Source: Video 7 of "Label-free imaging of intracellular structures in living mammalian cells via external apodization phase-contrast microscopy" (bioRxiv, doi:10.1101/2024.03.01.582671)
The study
The authors use external apodization phase-contrast (ExAPC) microscopy, a label-free method that turns phase shifts of light passing through the cell into image contrast, to film structures inside living cultured cells, and combine it with fluorescence to identify some of them.

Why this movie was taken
It tests the method on a known biomolecular condensate. Live human osteosarcoma U-2 OS cells transiently express insulin receptor substrate 1 fused to GFP (GFP-IRS-1), a signalling protein that gathers into bodies called IRS-1 droplets. No drug or stimulus is mentioned for this movie. Three panels show the same field: left, merge; middle, GFP-IRS1 epifluorescence, displayed in yellow; right, ExAPC in grey, unlabelled. 100x oil objective, 37°C. One frame per minute, 61 frames, clock (h:mm:ss.ms) from 0:00:00 to 1:00:00. Scale bar 10 µm (short bar in each panel; the longer line under the right panel is not explained).

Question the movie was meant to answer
How do the IRS-1 droplets look and behave over an hour, and how does the ExAPC view compare with the fluorescence view?

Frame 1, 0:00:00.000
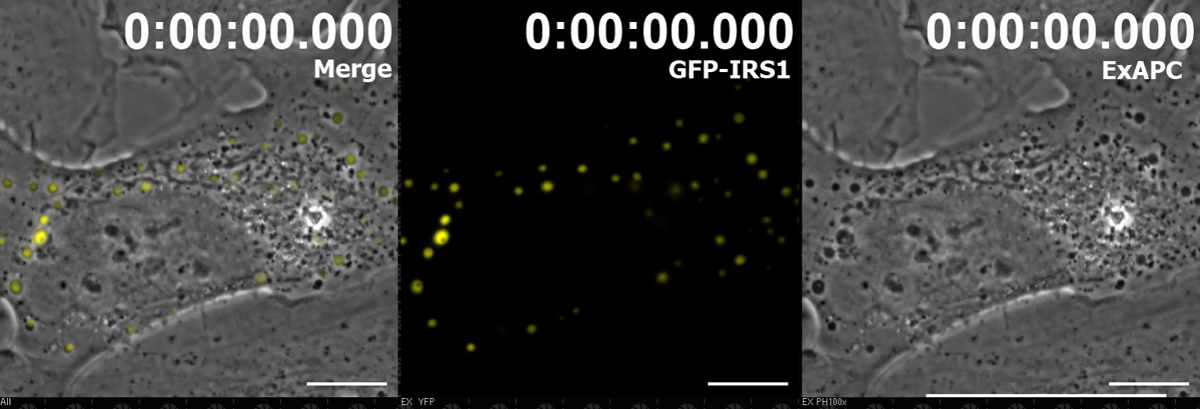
The filmed cell is a U-2 OS osteosarcoma cell transiently expressing GFP-IRS-1. IRS-1 is an adaptor: activated insulin and IGF-1 receptors phosphorylate its tyrosines, which then recruit PI3K and other effectors. Beyond its membrane- and receptor-binding domains, IRS-1 is largely a long disordered tail, and many weak contacts between such molecules can condense them into membraneless bodies. Expression level probably contributes here: in other U-2 OS cells, higher IRS1-GFP expression gave more and larger condensates [PMC9256590].

At the start, IRS-1 has already condensed. About 35 discrete, mostly round droplets, up to roughly 2 µm across, are scattered through the cytoplasm around a droplet-free nucleus, whose nucleoli stand out as dark bodies. Roundness fits surface tension but does not prove liquidity. Very little GFP shows between droplets at this display setting. The brightest cluster sits beside the nucleus, opposite the organelle-crowded zone, and two large droplets contain dim pockets that apparently exclude IRS-1.

Many droplets coincide with smooth dark discs in ExAPC, suggesting material optically denser than the cytosol. Numerous other dark granules lack GFP, probably lipid droplets or lysosomes, so phase contrast alone cannot identify IRS-1. The bright ring in the organelle-rich zone also lacks matching GFP; its identity is uncertain.

The coming hour tests whether droplets move, fuse, grow or dissolve.

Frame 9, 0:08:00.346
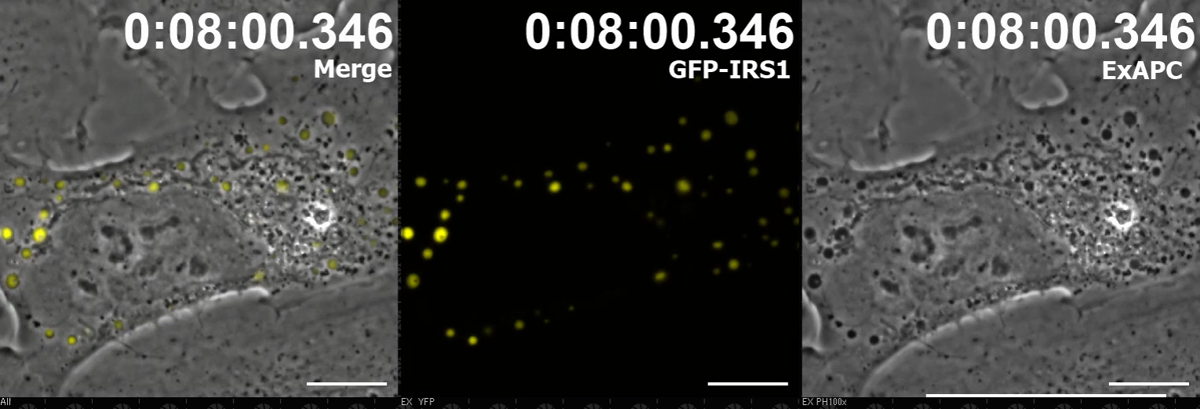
The IRS-1 droplets already behave like liquid, with a first fusion along the nuclear margin above the brightest cluster. Two neighbours draw together until 2:00, and at 3:00 one larger, round droplet replaces both, in GFP and ExAPC alike. It stays single and carries roughly the combined GFP signal of its parents, so fusion fits better than one droplet leaving focus.

A second pair coalesces at the cytoplasmic margin beyond the organelle-rich zone. A small droplet approaches a larger neighbour, reaches it by 7:00, and a minute later one larger, slightly lobed body replaces both. Surface tension would drive this by reducing total interface; the lobing suggests rounding is incomplete. Within the organelle zone, two faint, blurred droplets join into one elongated spot at 4:00 that is more compact and brighter by 5:00; fusion is plausible, but rising into focus would contribute.

The brightest neighbours beside the nucleus stay distinct although very close, perhaps because they lie at different depths or organelles separate them. Most other droplets only jostle, probably pushed by cytoplasmic stirring and organelle traffic. Two below the nucleus have drawn closer. A bright droplet at the field edge appears within the last minute, so it probably moved in rather than condensed there.

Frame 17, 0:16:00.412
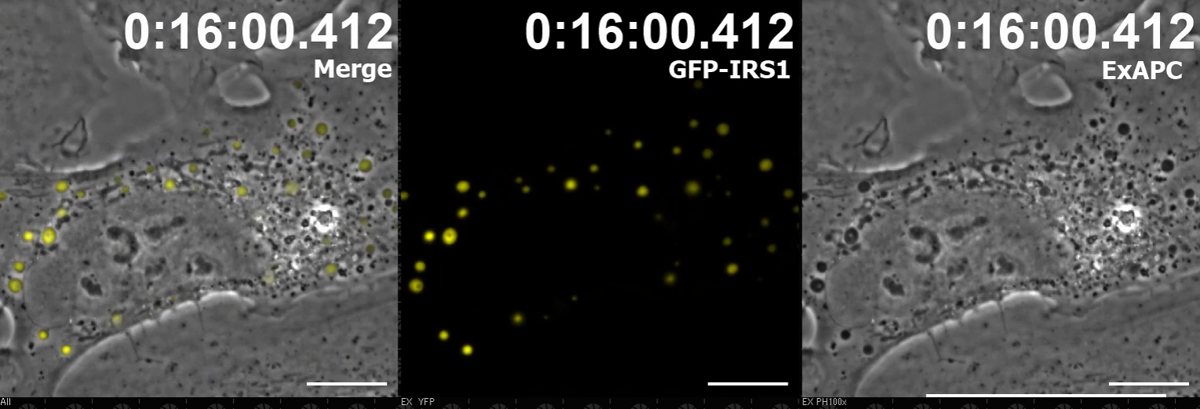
The IRS-1 droplets keep coarsening by fusion, strengthening the liquid-like reading. At the nuclear margin, above the brightest cluster, the droplet formed by the earlier merger there meets a similar neighbour: two bodies at 9:00 are one larger, brighter, slightly elongated body at 10:00, rounder by 12:00 and single through 16:00. That makes chance overlap in depth less likely, although focus may add to its brightness. Near the organelle zone, a small droplet joins a larger one as a lobed body at 9:00 that has rounded by 11:00, a clear view of coalescence in progress. At the cell's far side, a medium droplet and a smaller one that had stayed close for many minutes become one larger, round droplet between 15:00 and 16:00, with one larger dark disc in ExAPC. The earlier lobed product now looks round too, consistent with surface tension completing its relaxation.

Encounters probably limit fusion: once droplets meet, merging takes a couple of minutes or less, whereas many neighbours never meet. The bright droplet at the cluster's outer edge has moved closer to the large pocketed one, yet they remain separate, and the pair below the nucleus has drifted slightly apart again.

The large droplet's dim pocket has become more obvious, perhaps a trapped dilute phase or an excluded organelle, though a focus shift could also expose it.

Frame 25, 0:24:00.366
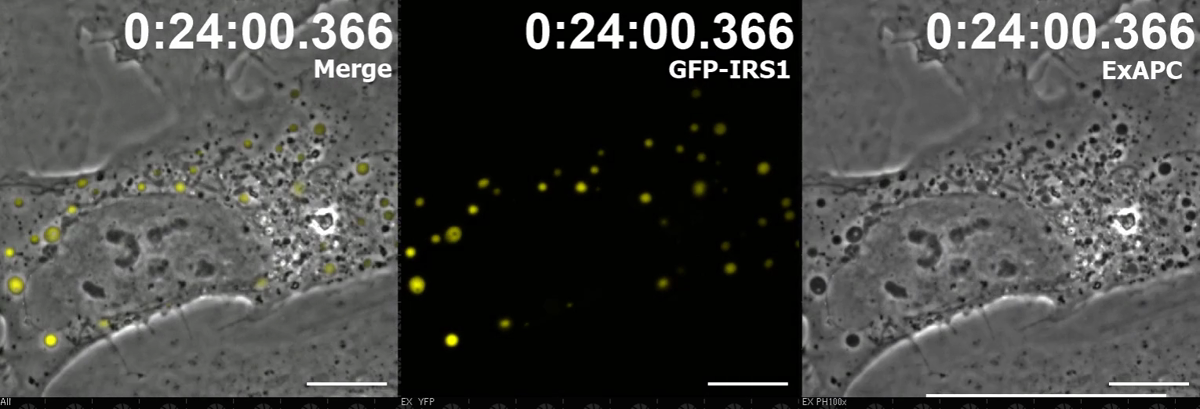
The IRS-1 droplets keep coarsening, now in the bright group beside the nucleus. Two unequal neighbours at the group's lower end form one elongated body at 17:00, which is nearly round by 18:00 and stays single. This strongly elongated intermediate is the clearest sign so far of liquid coalescence, with surface tension driving most of the rounding within about a minute. One-minute sampling sets only an upper bound, so viscosity cannot be read off.

The pair below the nucleus, earlier drifting apart, has also met: two droplets at 17:00 are one larger, brighter, round droplet at 18:00, with one larger dark disc in ExAPC. Random encounters therefore probably still limit fusion. Two small droplets above the nucleus probably merge too, between 20:00 and 21:00.

The pocketed droplet persists unfused. By 24:00 it looks dimmer and more ring-like, and its small neighbour dims as well, which suggests a depth change more than loss of IRS-1. The newly fused droplet also shows faint inner pockets, already visible in one parent.

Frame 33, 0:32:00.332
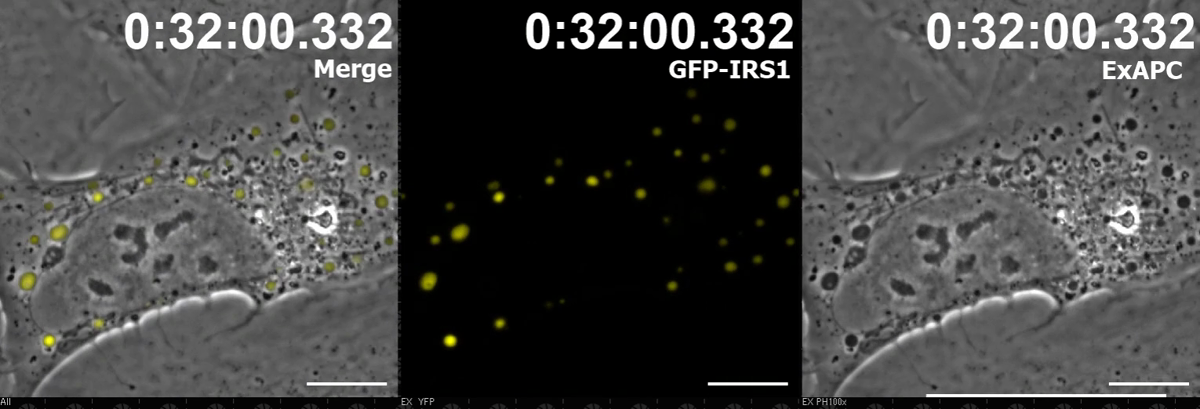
The IRS-1 droplets are still coarsening. At the cell's far side, beyond the organelle zone, two neighbours become one larger round droplet within a minute (25:00), and it stays single to 32:00, favouring fusion over chance overlap.

The pocketed droplet beside the nucleus, until now a holdout, probably also fuses. At 26:00 its small neighbour is gone and the droplet is about a quarter larger in area and brighter; from 27:00 to 32:00 it is a full, oval body with a less obvious pocket. Refocusing may add to the brightness, consistent with earlier dimming being a depth change. The small droplet beside it at 32:00 is a different one that moved in from near the large droplet at the field edge.

The blurred droplet in the organelle zone changes shape instead: nearly round at 26:00, it looks stretched and two-lobed at 28:00 and stays elongated to 32:00. Organelles may squeeze it, or it may be two droplets at different depths sliding past each other.

ExAPC also shows GFP-negative, ring-like bodies becoming conspicuous around the nucleus and organelle zone by 31:00–32:00. They could be swelling vacuoles or endosomes, or structures entering focus; GFP separates them from IRS-1 condensates.

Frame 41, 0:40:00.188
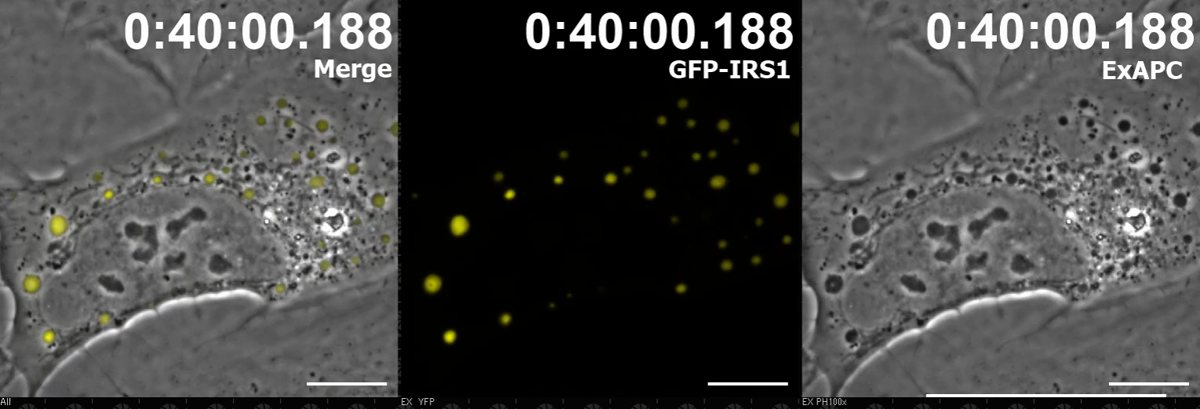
The IRS-1 droplets keep coarsening, and the once-pocketed droplet beside the nucleus does most of the absorbing. A small droplet between the two large ones lies just off it at 34:00–35:00. At 36:00 that neighbour is gone in GFP and ExAPC, and the large droplet is about a quarter larger in area with a matching gain in GFP, so it has very probably captured the neighbour.

Another small droplet sits above it from 35:00, kept apart by a gap that narrows from about 1 µm to under half a micrometre by 39:00. At 40:00 it is gone. Fusion is likely, but so small an addition would barely enlarge the big droplet and refocusing has brightened it, so growth cannot prove it. The slow step was closing the gap, not merging after contact.

The large droplet near the field edge is lobed at 35:00 and nearly round a minute later, without lasting gain in size or GFP. It was probably indented or overlain by the dark GFP-negative granules beside it, and its recovery fits a deformable liquid.

Other close pairs along the nuclear margin and in the organelle zone approach and separate again. The elongated droplet in the organelle zone becomes more compact, through either rounding or refocusing.

One GFP-negative ring-like body persists while changing shape, but others fade from view, which weakens the idea of general vacuole swelling.

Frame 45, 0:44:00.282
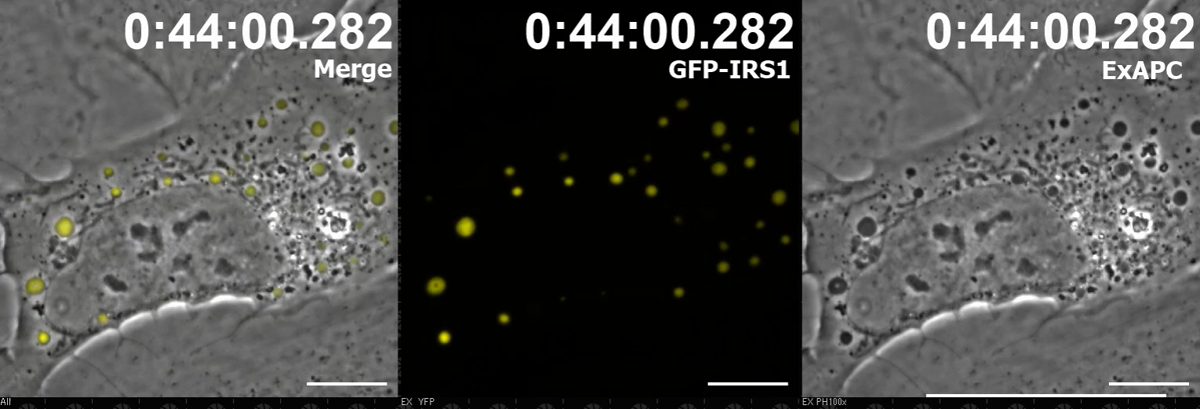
The IRS-1 droplets are still coarsening, now with a clear coalescence at the cell's far side, beyond the organelle zone. Two unequal droplets close in on each other through 42:00. By 43:00 a single tilted, elongated body has replaced them, and by 44:00 it is fuller and nearly round. ExAPC likewise shows one larger dark disc in place of two. Approach takes minutes but merging and most of the rounding take about one or two, so encounters probably still set the pace even this late, with no sign that these droplets have hardened.

A faint small droplet passes close to the product and moves off unfused. Two small droplets in the organelle zone nearly touch at 41:00, then separate, perhaps because they lie at different depths. The once-pocketed droplet beside the nucleus stays single and round, supporting its fusion at 40:00.

The nucleoli look paler and more broken up while GFP-negative granules stand out more darkly, probably a focus shift rather than nucleolar disassembly.

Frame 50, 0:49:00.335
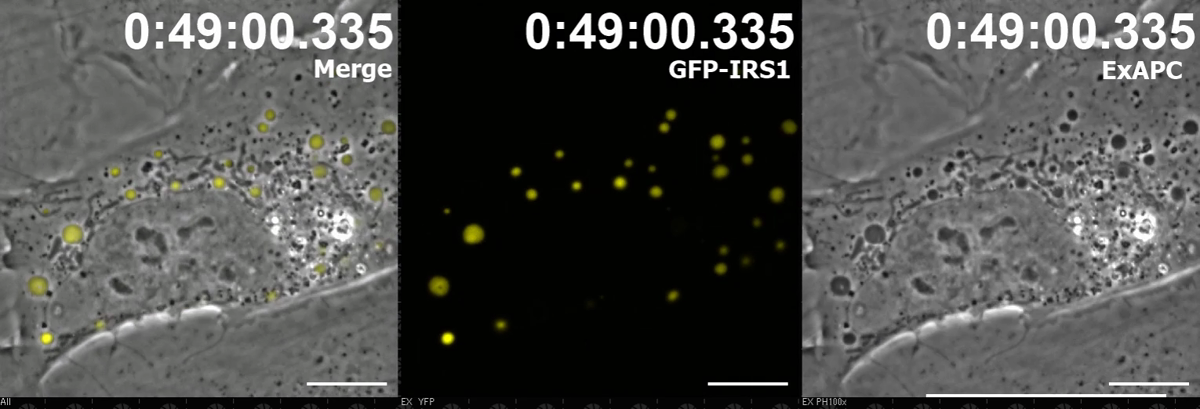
The IRS-1 droplets are probably still coarsening, but encounters without merging dominate this interval. Between the two large droplets beyond the organelle zone, two small ones draw together until 46:00; a minute later only one remains. The survivor is dimmer and no larger, whereas the upper large droplet is abruptly wider, from about 1.7 to nearly 2 µm, brighter and already round. That fits capture by the large droplet better than fusion between the small ones, though refocusing must add to the brightness, which rises by more than the lost droplet held. The two large droplets also move closer without touching.

Nearby, a medium-sized pair closes almost to contact from 47:00 to 49:00 yet stays two bodies, and two small droplets near the nuclear margin shift around each other unfused. Proximity alone is still not enough. The once-pocketed droplet shows a notch at 45:00 that has mostly gone a minute later, while its ExAPC disc stays round; an organelle crossing it fits better than fission.

A faint droplet in the organelle zone blurs and nearly vanishes, more likely by leaving focus than by dissolving. ExAPC now shows thread-like, GFP-negative structures along the nuclear margin, probably mitochondria, that could steer or separate droplets.

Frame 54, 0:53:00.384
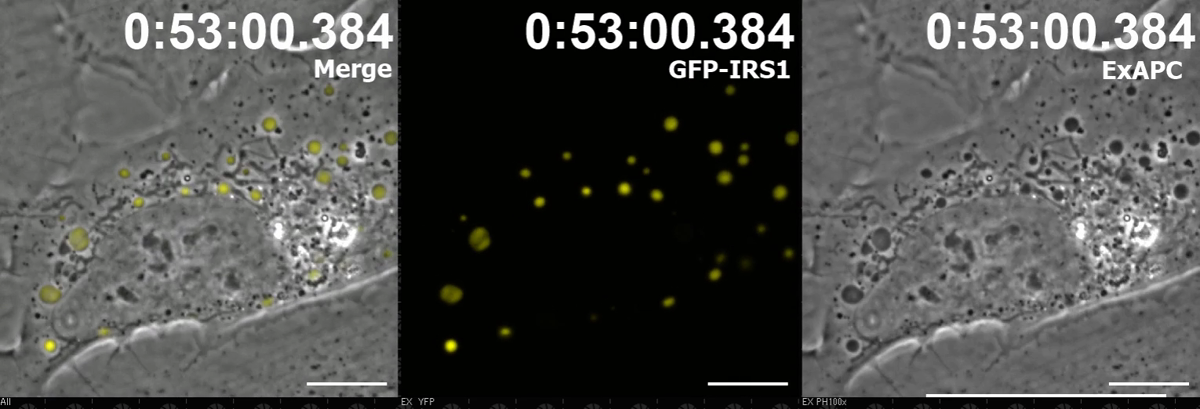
The IRS-1 droplets are still merging late in the hour. The medium-sized pair at the cell's far side, which stopped just short of contact at 49:00, remains two bodies at 51:00. By 52:00 one larger, round droplet replaces them and persists at 53:00, with about their combined GFP and one larger dark disc in ExAPC. After minutes of close proximity, joining and rounding fit within a minute, so reaching contact is probably the slow step.

Other neighbours, including the two large droplets nearby, stay separate. The once-pocketed droplet beside the nucleus looks lobed at 51:00, then dimmer and oval, crossed by a dim diagonal band, at 53:00. Its outline barely grows and its GFP falls by about a third from 50:00, so nothing suggests that it absorbed a neighbour. The other large droplet beside it dims at the same time while droplets at the far side keep their brightness, which points to a local depth change rather than bleaching or loss of IRS-1.

GFP-negative threads, probably mitochondria, now extend and bend from minute to minute among the droplets. Their movement could stir droplets together or keep them apart, though no thread visibly drives this fusion.

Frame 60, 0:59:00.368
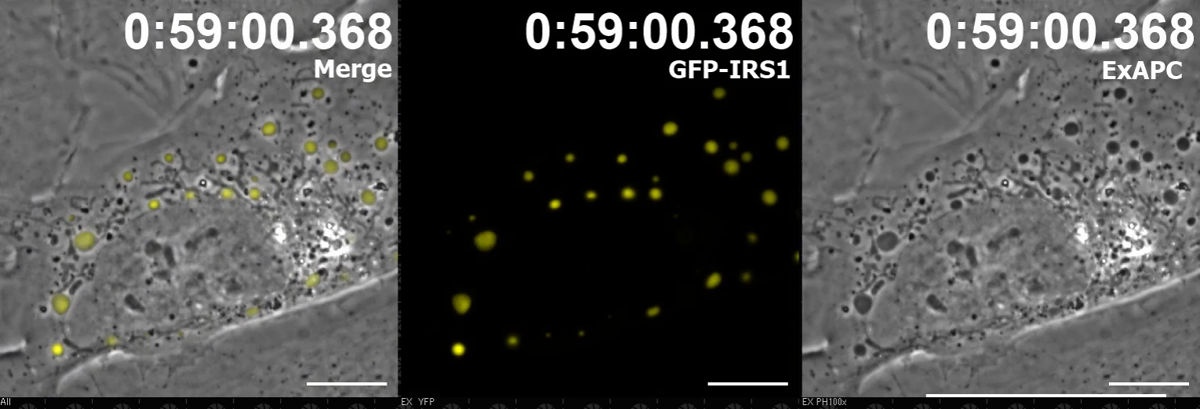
The IRS-1 droplets keep their liquid character near the hour's end, though most encounters now leave them separate. At the lower edge of the organelle zone, a bright droplet and a dimmer one stay close but distinct through 57:00. They join end to end at 58:00, and one tilted, elongated body remains at 59:00. It has had only a minute to relax, so this is a probable fusion still rounding, or two droplets that overlap in depth.

The once-pocketed droplet carries its dim band as a seam through 57:00 and is stretched lengthwise at 54:00–55:00, yet at 59:00 it is again one full, brighter and rounder body. Its ExAPC disc keeps a single unbroken outline throughout. Recovery without separation argues against fission; a changing focal plane through internal pockets, or a thin organelle crossing it, fits better.

A GFP-negative thread, probably a mitochondrion, extends several micrometres past the large peripheral droplet by 57:00 and is no longer seen there at 59:00. The droplet barely moves, so this contact neither tows nor visibly deforms it. Small GFP-negative granules also touch it without merging, consistent with a distinct material or a membrane boundary.

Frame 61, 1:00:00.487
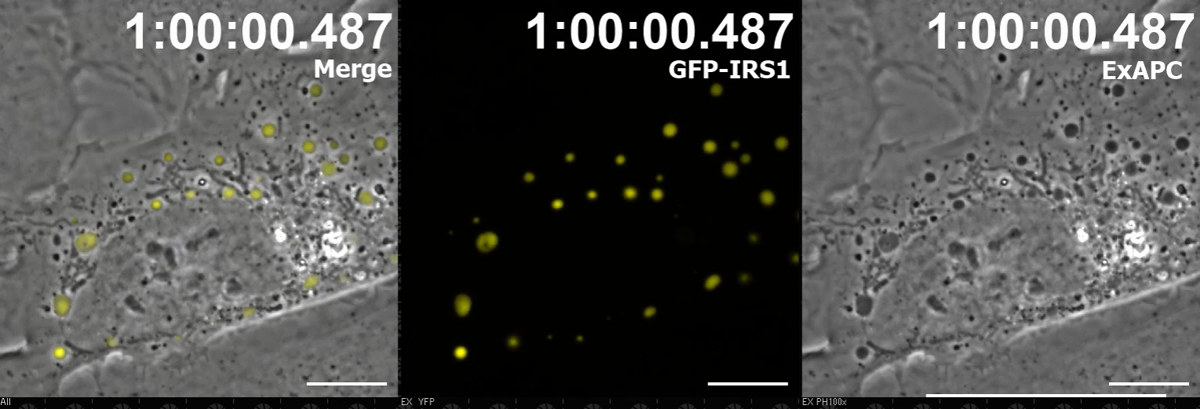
In the last minute the IRS-1 droplets jostle without a clear new merger, so the hour ends with slow coarsening, not a finished process. The tilted body at the lower edge of the organelle zone is still single but no rounder than a minute before. It is relaxing more slowly than earlier pairs, perhaps because organelles crowd it, or it is two droplets overlapping in depth.

The large droplet at the upper side of the bright group now shows dim pockets in GFP, with dark specks inside its ExAPC disc. A small neighbour beside it stays separate. The pockets probably come into view by refocusing and could be trapped dilute phase or small organelles in or across the droplet. At the cell border, a pale round body and a wavy thread, probably a mitochondrion, lack GFP.

Over the hour, fusion and rounding support liquid-like condensates, while contact appears limiting. ExAPC shows their shapes together with the surrounding organelles, but GFP is still needed to identify IRS-1. Internal exchange was not measured.

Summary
GFP-IRS-1, an adaptor protein with a long disordered tail, had already condensed into about 35 resolved cytoplasmic droplets at 0:00, leaving the nucleus free of them; expression level probably favours this. Over the hour the droplets coarsened. Neighbours jostled, met and became one body, first at the nuclear margin (2:00–3:00), then at the cytoplasmic margin (7:00–8:00), and again at the nuclear margin (9:00–10:00). Beside the nucleus, an elongated body at 17:00 was nearly round by 18:00. At the cell's far side, mergers followed at 15:00–16:00, 24:00–25:00, 42:00–44:00 and 51:00–52:00. Surface tension would explain both joining and rounding, which took about one to two minutes in the clearest cases, whereas approach took longer and many close pairs separated. Contact therefore probably sets the pace. By 1:00:00 about 26 droplets were resolved, and the largest, beside the nucleus, was about 2.6 µm across its visible edge, against 2.2 µm at the start. Some losses and dimming reflect depth changes or droplets leaving the field. No droplet clearly split or dissolved.

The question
The movie answers this partly. IRS-1 droplets look mostly round, move with the cytoplasm and coalesce like liquids, best shown at 17:00–18:00, 42:00–44:00 and 51:00–52:00; several products carry about the combined GFP of their parents. Liquidity is inferred from shape and fusion, because internal exchange was not measured here and overlap in depth remains possible for some pairs. In C2C12 myoblasts, GFP-IRS-1 droplets fused and recovered fast after photobleaching [PMC9240053]. In ExAPC, many droplets match smooth dark discs that merge along with the GFP bodies, so the method follows them without label. It adds nuclear borders, nucleoli, granules and threads, and so shows each droplet's surroundings (0:00, 40:00, 53:00). GFP-negative granules look similar, however, so fluorescence is still needed for identification. One cell, without stimulus, says nothing about signalling.

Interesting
1. Large droplets contain dim pockets (0:00, 24:00, 1:00:00), sometimes with ExAPC specks, and one carried a dim seam from 53:00 to 57:00 without splitting. They could be trapped dilute phase, a second phase or organelles overlying or caught in the droplet. In three-dimensional reconstructions, IRS1-GFP condensates were solid rather than hollow [PMC9256590], so these may be exceptions or overlap. I am fairly sure the pockets exist, but unsure what they are. Confocal stacks with membrane, RNA and diffusible-protein markers would test this.

2. Some droplets stay within a micrometre of each other for minutes without merging; one small neighbour stayed beside the once-pocketed droplet from about 35:00 until 39:00, yet a visible gap remained and it was gone a minute after nearly closing. Organelles or a depth offset could delay contact; a surface coat that resists merging is not needed to explain it. Confidence is moderate for the delay and low for a barrier. Fast three-dimensional imaging with mitochondrial and cytoskeletal markers, then cytoskeletal disruption, could separate these causes.

3. At 53:00 a small droplet beside the nucleus outshines two larger neighbours. Focus probably contributes, since both neighbours had just dimmed, but droplets might also differ in IRS-1 concentration or in their partner proteins. Confidence in a real difference is low. Calibrated GFP stacks with quantitative phase imaging, plus labelling of partner proteins, would test it.

